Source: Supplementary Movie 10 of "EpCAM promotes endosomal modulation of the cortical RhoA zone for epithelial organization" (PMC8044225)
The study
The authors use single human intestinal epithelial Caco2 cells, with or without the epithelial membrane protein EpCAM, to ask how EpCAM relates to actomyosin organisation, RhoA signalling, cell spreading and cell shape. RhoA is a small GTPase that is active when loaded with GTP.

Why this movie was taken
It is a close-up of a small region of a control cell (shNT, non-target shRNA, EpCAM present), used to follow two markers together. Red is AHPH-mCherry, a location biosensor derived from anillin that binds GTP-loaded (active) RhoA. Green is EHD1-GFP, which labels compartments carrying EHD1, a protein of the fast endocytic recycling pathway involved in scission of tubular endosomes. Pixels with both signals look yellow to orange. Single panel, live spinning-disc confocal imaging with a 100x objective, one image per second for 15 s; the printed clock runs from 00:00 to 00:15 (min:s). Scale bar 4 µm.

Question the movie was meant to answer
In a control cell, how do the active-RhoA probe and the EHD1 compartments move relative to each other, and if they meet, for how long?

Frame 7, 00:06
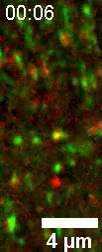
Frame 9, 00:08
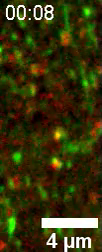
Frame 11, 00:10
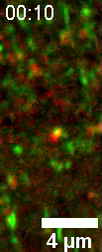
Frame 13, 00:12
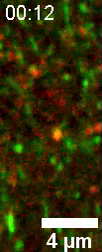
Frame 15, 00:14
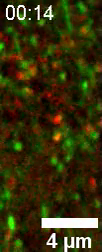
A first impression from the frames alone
An EHD1 compartment divides into a lasting doublet as an active-RhoA carrier passes through it. Seen: EHD1 is one compact round body at 00:05 to 00:06. It broadens when the AHPH carrier touches it at 00:07 and is two-lobed around the AHPH signal at 00:08. From 00:09 to 00:15 it remains two dimmer bodies about 0.6 to 0.7 µm apart. Known: EHD1 can cut narrow membrane tubes in reconstitution. Inference: the carrier's passage may trigger or pull apart an EHD1 membrane. Against this, two lobes were already visible at 00:03 to 00:04, so the carrier may only have unmasked two neighbours. A third nearby EHD1 spot was present before contact and is not a product.

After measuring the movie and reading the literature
Two neighbouring endosomes mistaken for one dividing
A green endosome seems to split as a red active-RhoA carrier passes, but in the one event examined two green bodies were already there about 11 seconds earlier, and in the one control cell tested carrier-touched spots became doublets no more often (8 of 269) than untouched ones (99 of 2,769).

The first reader saw one EHD1 compartment become a lasting pair as an active-RhoA carrier ran through it. Whether the two bodies have separate membranes, and whether EHD1 scission occurs, cannot be tested in these movies. What can be tested went against a division.

The appearance is real. EHD1 is one round spot in frames 6-7, broad in frame 8, and a pair 0.57-0.70 µm apart from frame 10. The AHPH carrier overlaps it in frames 8-9, and red bleed-through does not make the lobes.

The step from "one, then two" to "divided" fails. The spot already had two lobes, 0.52 and 0.44 µm apart, in frames 4-5. The clip is also frames 13-28 of the full-cell Movie 9, so the site can be followed for longer. About 11-12 s before contact two EHD1 bodies lie 0.8-0.9 µm apart; they converge, blur into one, show as two, blur again, and part as the carrier passes. Light is conserved between the compact spot and the two lobes, which fits overlap but does not prove it. One fact favours the first reader: the parting at the carrier's passage is the longest at this site, about 20 s.

Do carriers make partings likelier? In this one control cell compact spots became doublets after 8 of 269 contacts and in 99 of 2769 non-contacts (3.0% and 3.6%; difference -2.9 to +2.2 points). Backwards play gave 10/280 and 97/2714, as chance meeting and parting predicts, and the detector found the reported event. Contacts shifted in time by 15-35 s gave 3.2-5.4%. This meets the reader's own refutation criterion, though only 6 of 122 contact sites had events, so a small effect remains possible. EpCAM-knockdown Movie 11 had more doublets after contact (10/299) than without (50/3456), and density did not explain it (4.4 expected), but time-shifted contacts were similar (2.4-3.2% against 3.3%), so place rather than contact is the simpler reading.

The source paper reports the contacts and exits. Fig. 8e shows this region at 7 and 11 s, unremarked; Supplementary Figs 9 and 10 are static overlap and mutant images. The nearest known process is kiss-and-run of vesicles on EHD1-bearing sorting endosomes (PMC9359993); EHD1 cuts tubes in vitro. 

Conclusion: two neighbouring EHD1 bodies, at times unresolved, coincide with a passing carrier (about 87%). Nothing new is established; interest is low.

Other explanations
1. The carrier pushes or pulls apart two touching but already separate bodies. For: parting within 1-2 s of passage, lasting about 20 s. Against: an earlier parting (frames 4-5) had no carrier; no excess in the control cell. About 8%.
2. Carrier-triggered EHD1 scission of one compartment. For: EHD1 cuts tubes under 25 nm radius in vitro (PMC6281616). Against: two bodies beforehand; no excess; no tube seen. About 2%.
3. One two-lobed compartment that turns or shifts focus, without division. For: lobes stay within about 1 µm; faint tails in frames 13-14. Against: one body came in from about 1 µm west and the other dims later while the first persists. About 3%.
4. Bleed-through or channel lag. Against: a check, and the doublet persists after the carrier has gone. Under 1%.

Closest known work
Nearest, opened: PMC9359993, Rab5/Rab11 vesicles kiss-and-run on SNX1/EHD1 sorting compartments in worm and HeLa cells, EHD1-dependent. Same: a brief vesicle visit to an EHD1 compartment. Differs: no Rho, and no host division in the passages read. PMC8044225 (source, opened): same clip, contacts and exits, no division claim. PMC6281616 (opened): purified EHD1 bulges and cuts thin tubes, no passing carrier. PMC7511005 (opened): EHD4 recruits EHD1 for endosome fission, inferred from larger endosomes after knockdown. PMC9274145 (abstract only): ER contact sets endosome bud fission. Left as new: nothing established; neighbouring endosomes meeting and parting is ordinary.

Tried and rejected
Template-matching the clip to Movie 9 worked (scale 0.59). BIC on Gaussian fits was not used: it prefers two even for compact frames. First population run included scale-bar pixels (12/333 vs 99/2785); repeated without them. Knockdown excess tested against density (survives: 10 vs 4.4) and time-shifted contacts (does not clearly survive: 3.3% vs 2.4-3.2%). In the control cell time-shifted contacts were higher (3.2-5.4%) than real ones (3.0%), which gives no support for triggering. Counts are spot-frames, not independent, hence the block bootstrap. Time-shifts wrap around the movie's end. Bleed-through rejected. Searches returned no report, among their hits, of a passing Rho carrier dividing an EHD1 endosome.

